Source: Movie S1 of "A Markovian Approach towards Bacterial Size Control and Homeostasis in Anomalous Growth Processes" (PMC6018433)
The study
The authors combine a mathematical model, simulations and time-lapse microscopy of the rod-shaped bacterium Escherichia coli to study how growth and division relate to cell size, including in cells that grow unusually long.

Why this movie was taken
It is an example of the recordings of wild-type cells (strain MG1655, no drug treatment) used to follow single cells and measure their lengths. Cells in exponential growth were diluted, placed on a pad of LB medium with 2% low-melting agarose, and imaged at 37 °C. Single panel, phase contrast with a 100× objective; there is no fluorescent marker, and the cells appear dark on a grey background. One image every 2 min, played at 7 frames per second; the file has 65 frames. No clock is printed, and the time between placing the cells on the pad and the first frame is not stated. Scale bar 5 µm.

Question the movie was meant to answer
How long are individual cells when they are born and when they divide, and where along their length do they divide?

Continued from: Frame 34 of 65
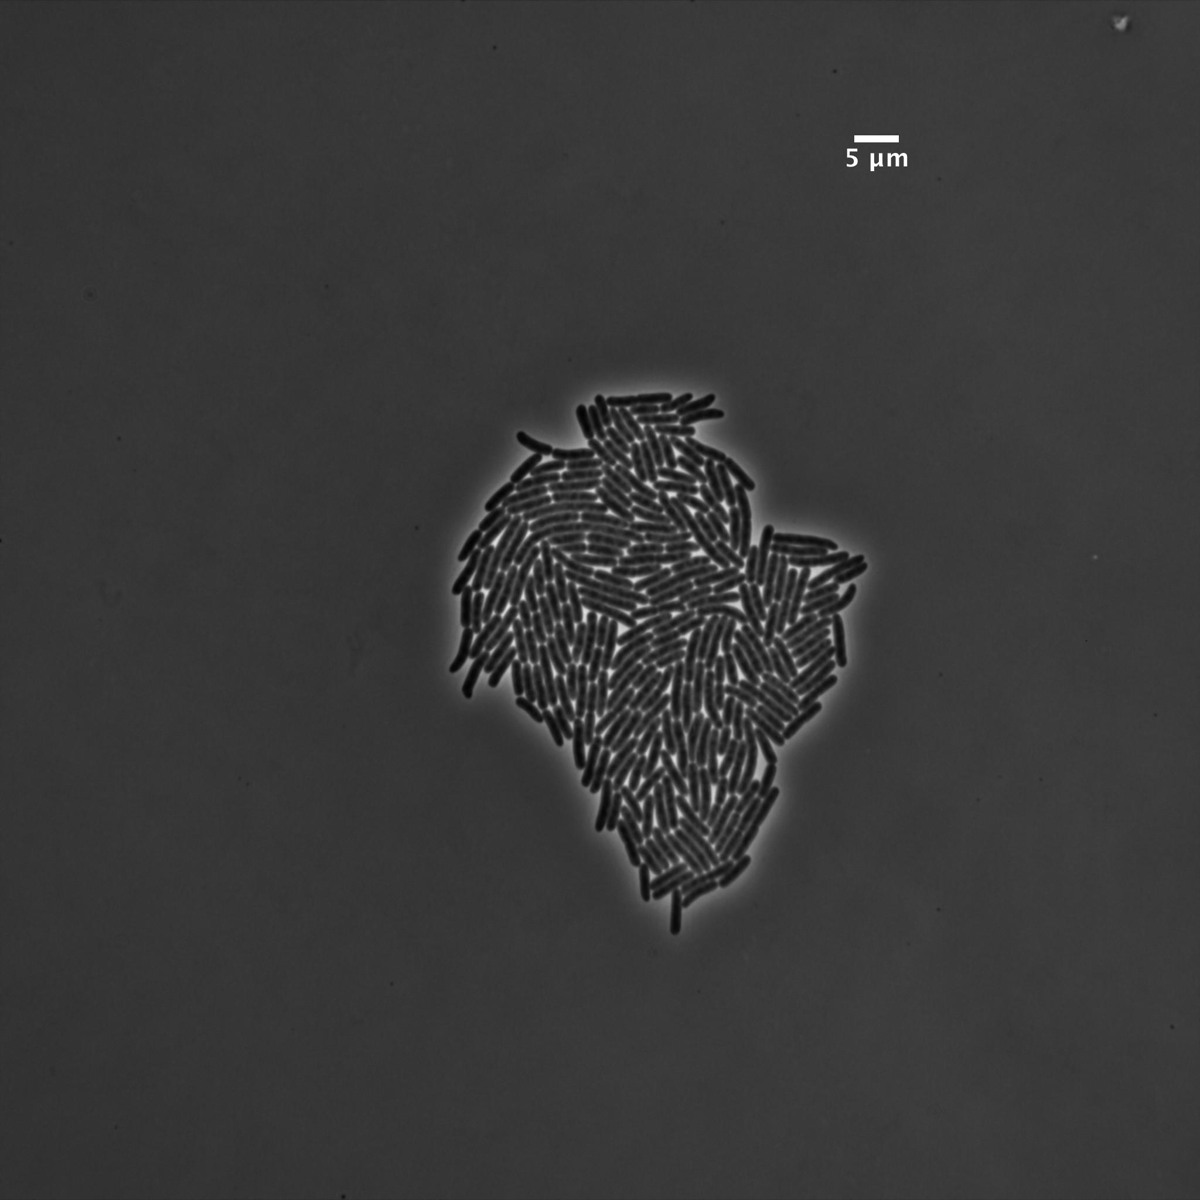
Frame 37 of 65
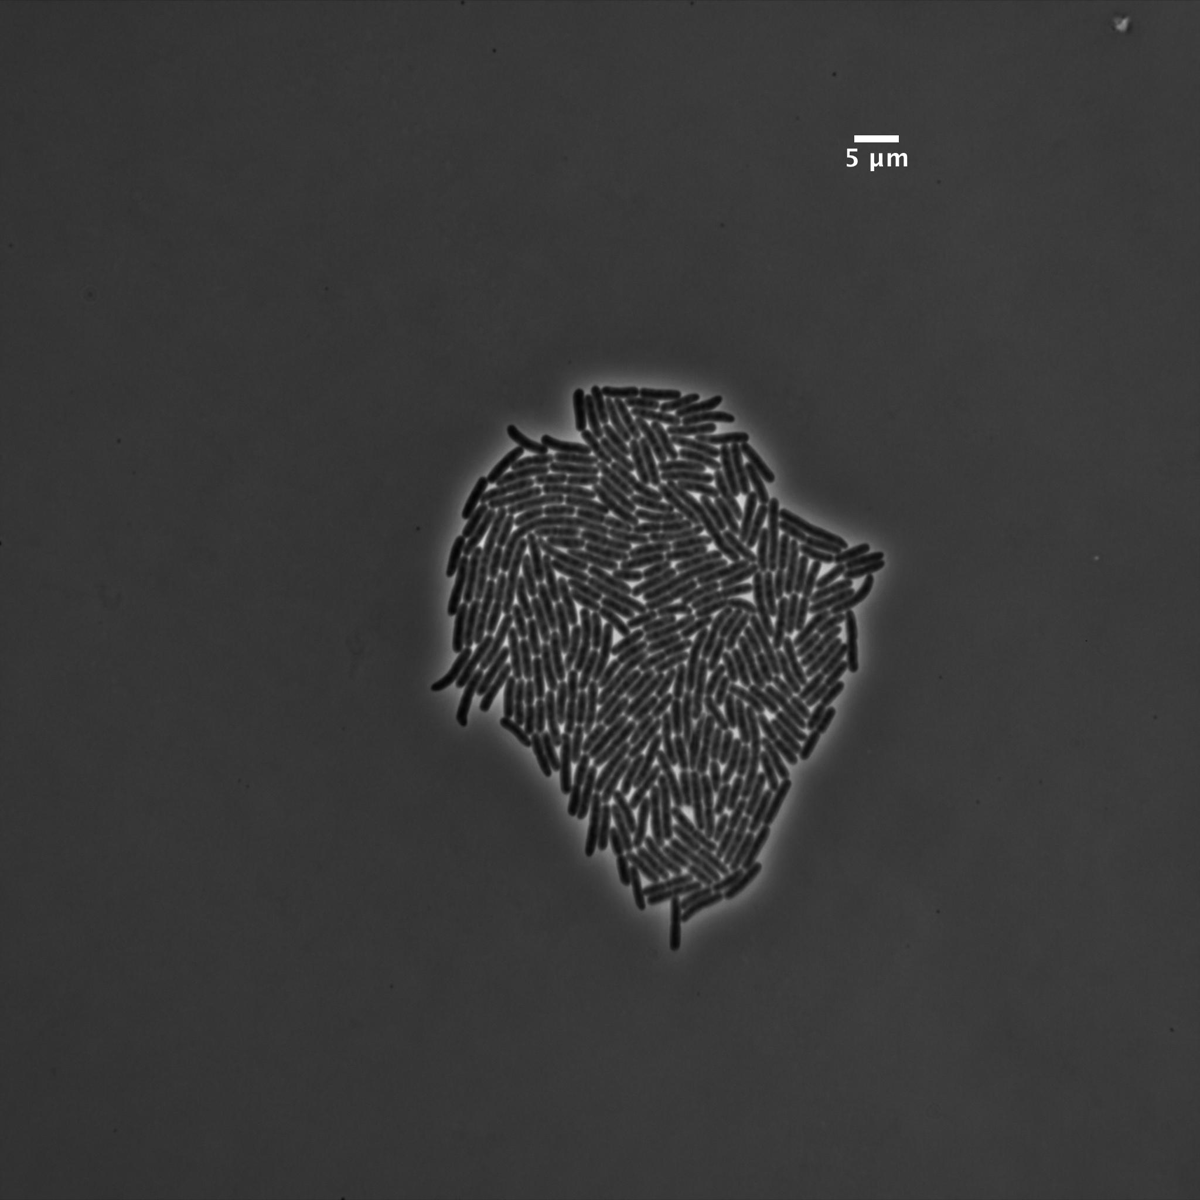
The colony is now expanding on all sides, rather than mainly filling its indentations: over 6 min it widens by about 8% and lengthens by about 4%. Growth throughout the layer probably pushes peripheral cells outward. Rods at the lower left swing out and splay, and the side lobe moves away from the colony's centre.

The bowed chain beside that lobe breaks its alignment at the kink. Its rods separate in direction and a small cell-free triangle opens, while the paired rods on top of the lobe tilt by roughly 15–20° and the notch becomes shallower. The gap above the lower tip closes within about 2 min as its edge rods fall into line, again fitting compression and reorientation rather than cell loss.

The lower tip rod lengthens from roughly 4.5 to 5.5 µm, still without clear division. Growth thus continues at the edge, and no filaments appear. Small gaps persist mainly where differently oriented patches meet, so the cells still seem to accommodate growth within one layer.

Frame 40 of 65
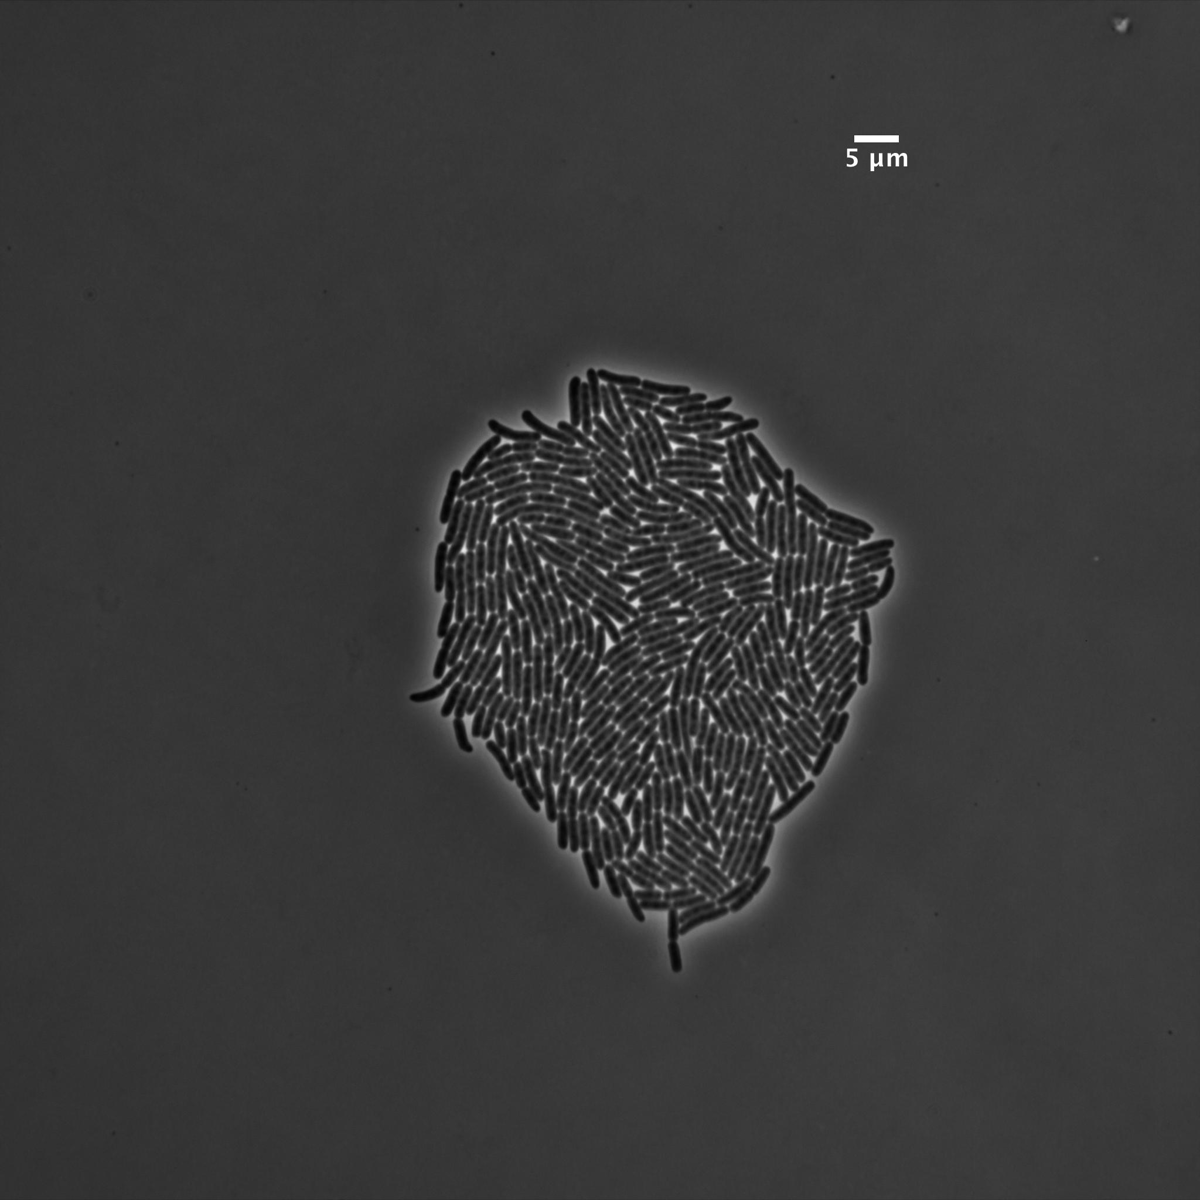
The lower tip rod gives the clearest complete single-cell cycle so far: it lengthens from about 5.5 to nearly 7 µm, a constriction appears within the first 2 min, and it splits into end-to-end sisters of roughly 3.5 and 3.3 µm. Division is therefore close to mid-cell, as expected from FtsZ ring placement. This rod was born at the tip at about 3.5 µm, so it took 22–24 min to double its length, close to the 24–25 min in which the whole colony doubles its area and slightly longer than the roughly 20 min typical of LB at 37 °C from other work.

The colony expands by about 7% both lengthwise and across, supporting growth throughout the layer. In the side lobe, rods rotate into parallel and close the triangular gap, mostly in the last few minutes. Elsewhere, pressure probably pivots edge rods outward: one beside the upper notch lifts its free end, and another on the lower right flank splays from its neighbours. Near the lower tip, one interior gap closes while another opens at a patch boundary. No filaments appear.

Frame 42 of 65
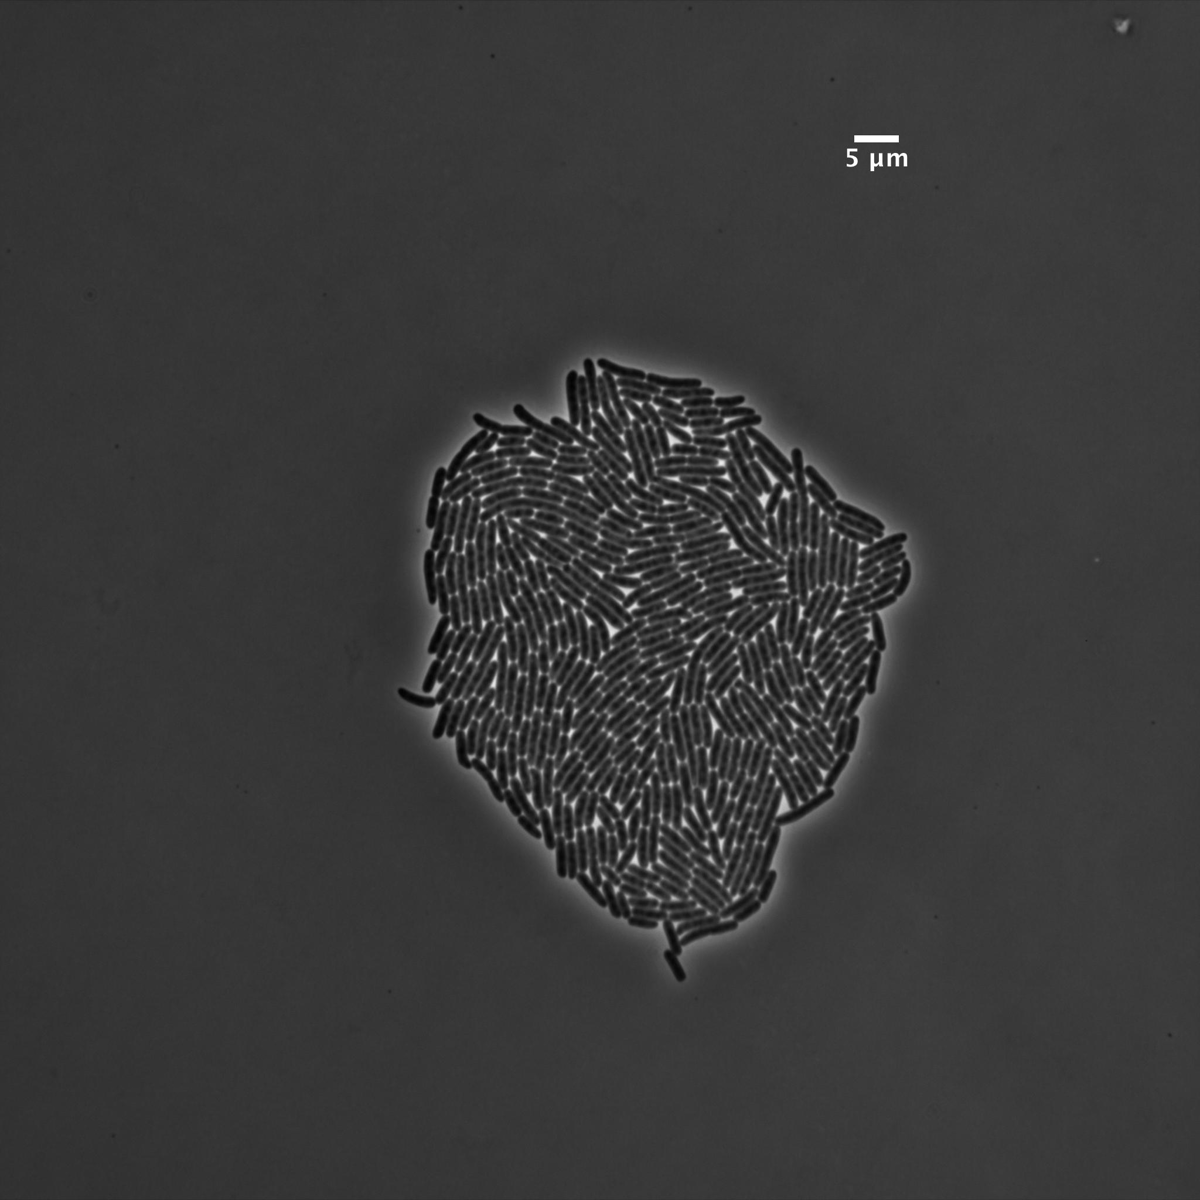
The newly divided sisters at the lower tip are now mechanically separate. From nearly straight end to end, they tilt by about 20–25° and their facing poles slip sideways past each other, each still about 3.5 µm long. Septation is therefore probably complete, which supports the near-mid-cell division reported earlier. On the upper-left margin, a rod of about 5.5 µm also appears to split into two similar halves.

The splayed rod on the lower right flank lengthens from roughly 6 to 7 µm in 4 min without clear division, about what a 20 min doubling time predicts. It pivots further outward, opening a cell-free triangle at its inner end.

The colony widens by about 6% and lengthens by about 3%. Along the lower left, jutting rods fold flat against the margin, so splaying there was temporary; the curved edge cell above them instead swings its free end upward. Growth pressure and friction with the pad probably drive both movements. No filaments appear.

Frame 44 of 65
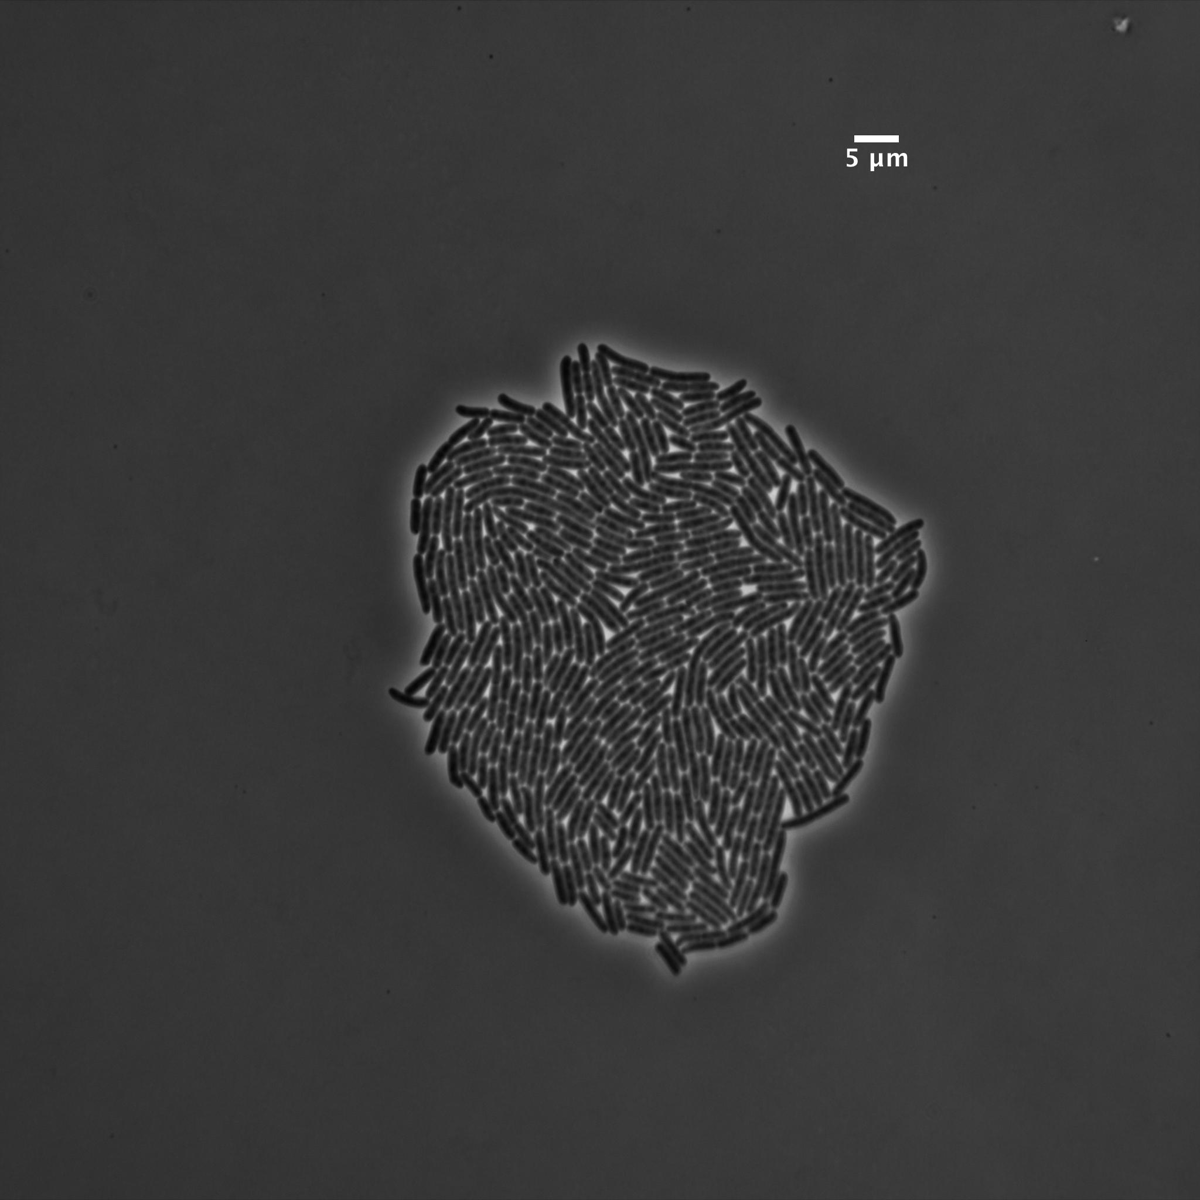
The separated sisters at the lower tip slide past each other until they lie side by side, so division has turned one line of growth into a pair within minutes. The inner sister moves outward by about 1 µm while the outer one draws back slightly. Pressure from the advancing margin probably drives the inner cell, and adhesion or capillary attraction under the pad may pull the pair together; both stay near 3.5–4 µm.

The splayed rod on the lower right flank reaches about 7.5 µm without a clear constriction, past the nearly 7 µm at which the tip rod divided. Length at division therefore varies between cells, as size-control studies expect.

The colony body widens by about 6% and lengthens by about 5%, so its area expands at close to the rate a 20–25 min doubling predicts. Edge rods keep reorienting: those on the upper left flatten, while one beside the curved left-hand cell swings out to form a V. A rectangular interior gap enlarges slightly, so crowding has not closed every packing defect.

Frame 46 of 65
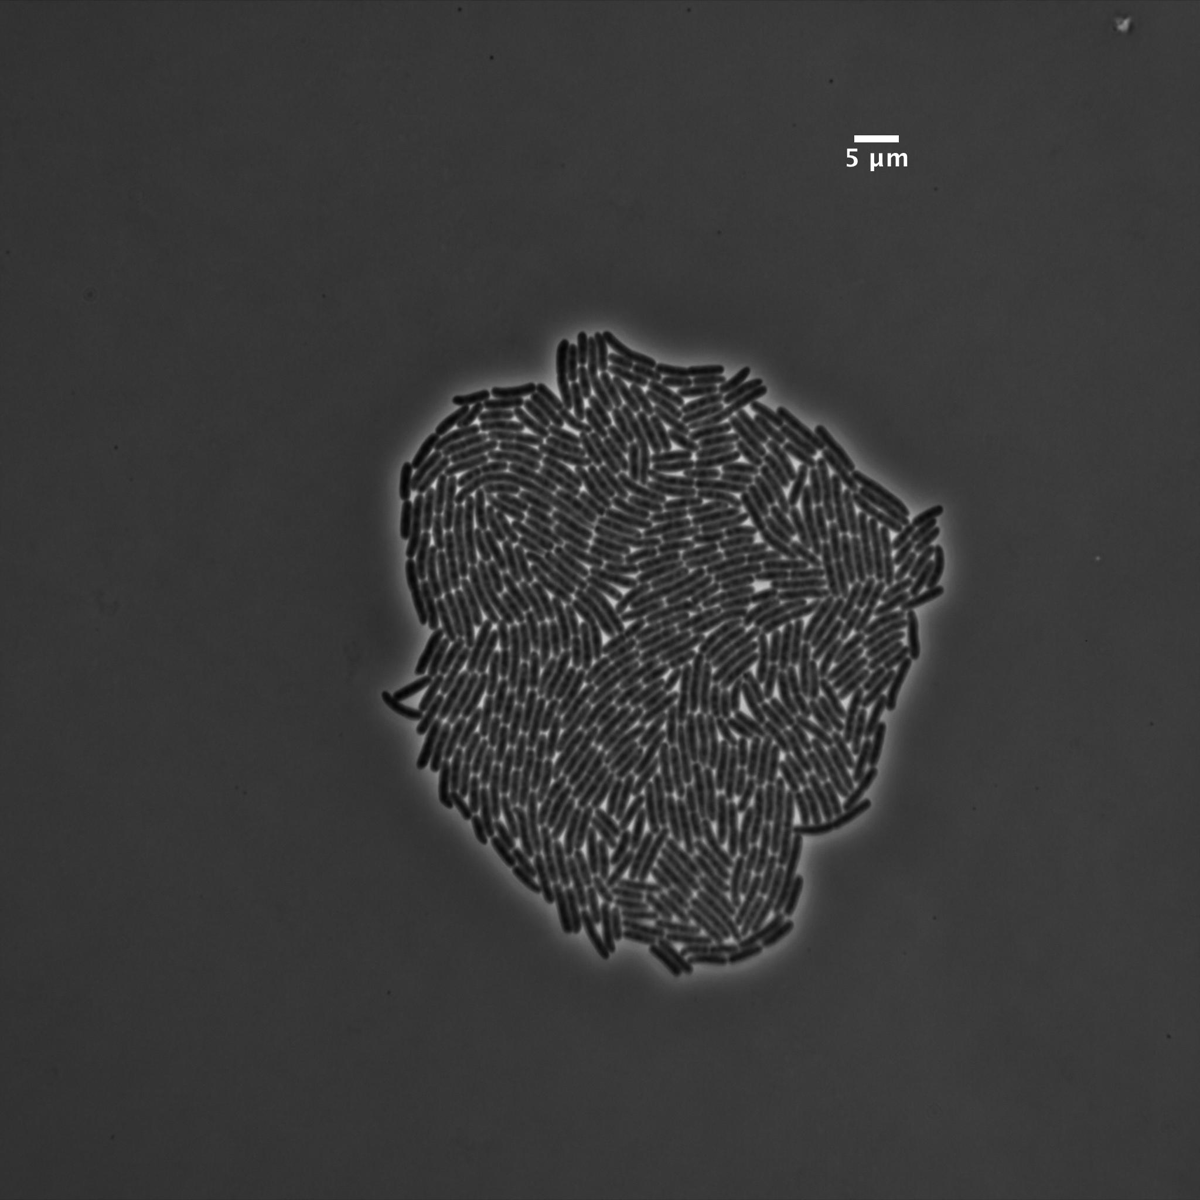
The growing colony now pushes its margin past the cells that had jutted from it and absorbs them into a smoother edge. Its area rises by about 12% in 4 min, a doubling near 24 min, so growth is undiminished. At the lower tip, the paired sisters hardly move while the margin advances nearly 2 µm, and they tip flatter against it. This suggests that friction with the pad holds loose cells until growth pressure reaches them.

On the upper right, a protruding rod folds flat within 2 min, and the gap around a loose rod inside it then closes. The upper-left rods also fall into line, but the V-shaped pair on the left still protrudes, with outer poles meeting.

The splayed lower-right rod is now roughly 9 µm and bends near its middle; no clear constriction is resolved, so division remains uncertain. Its inner triangle shrinks while another opens inside the right half where patches meet, and the rectangular gap persists. No second layer is apparent.

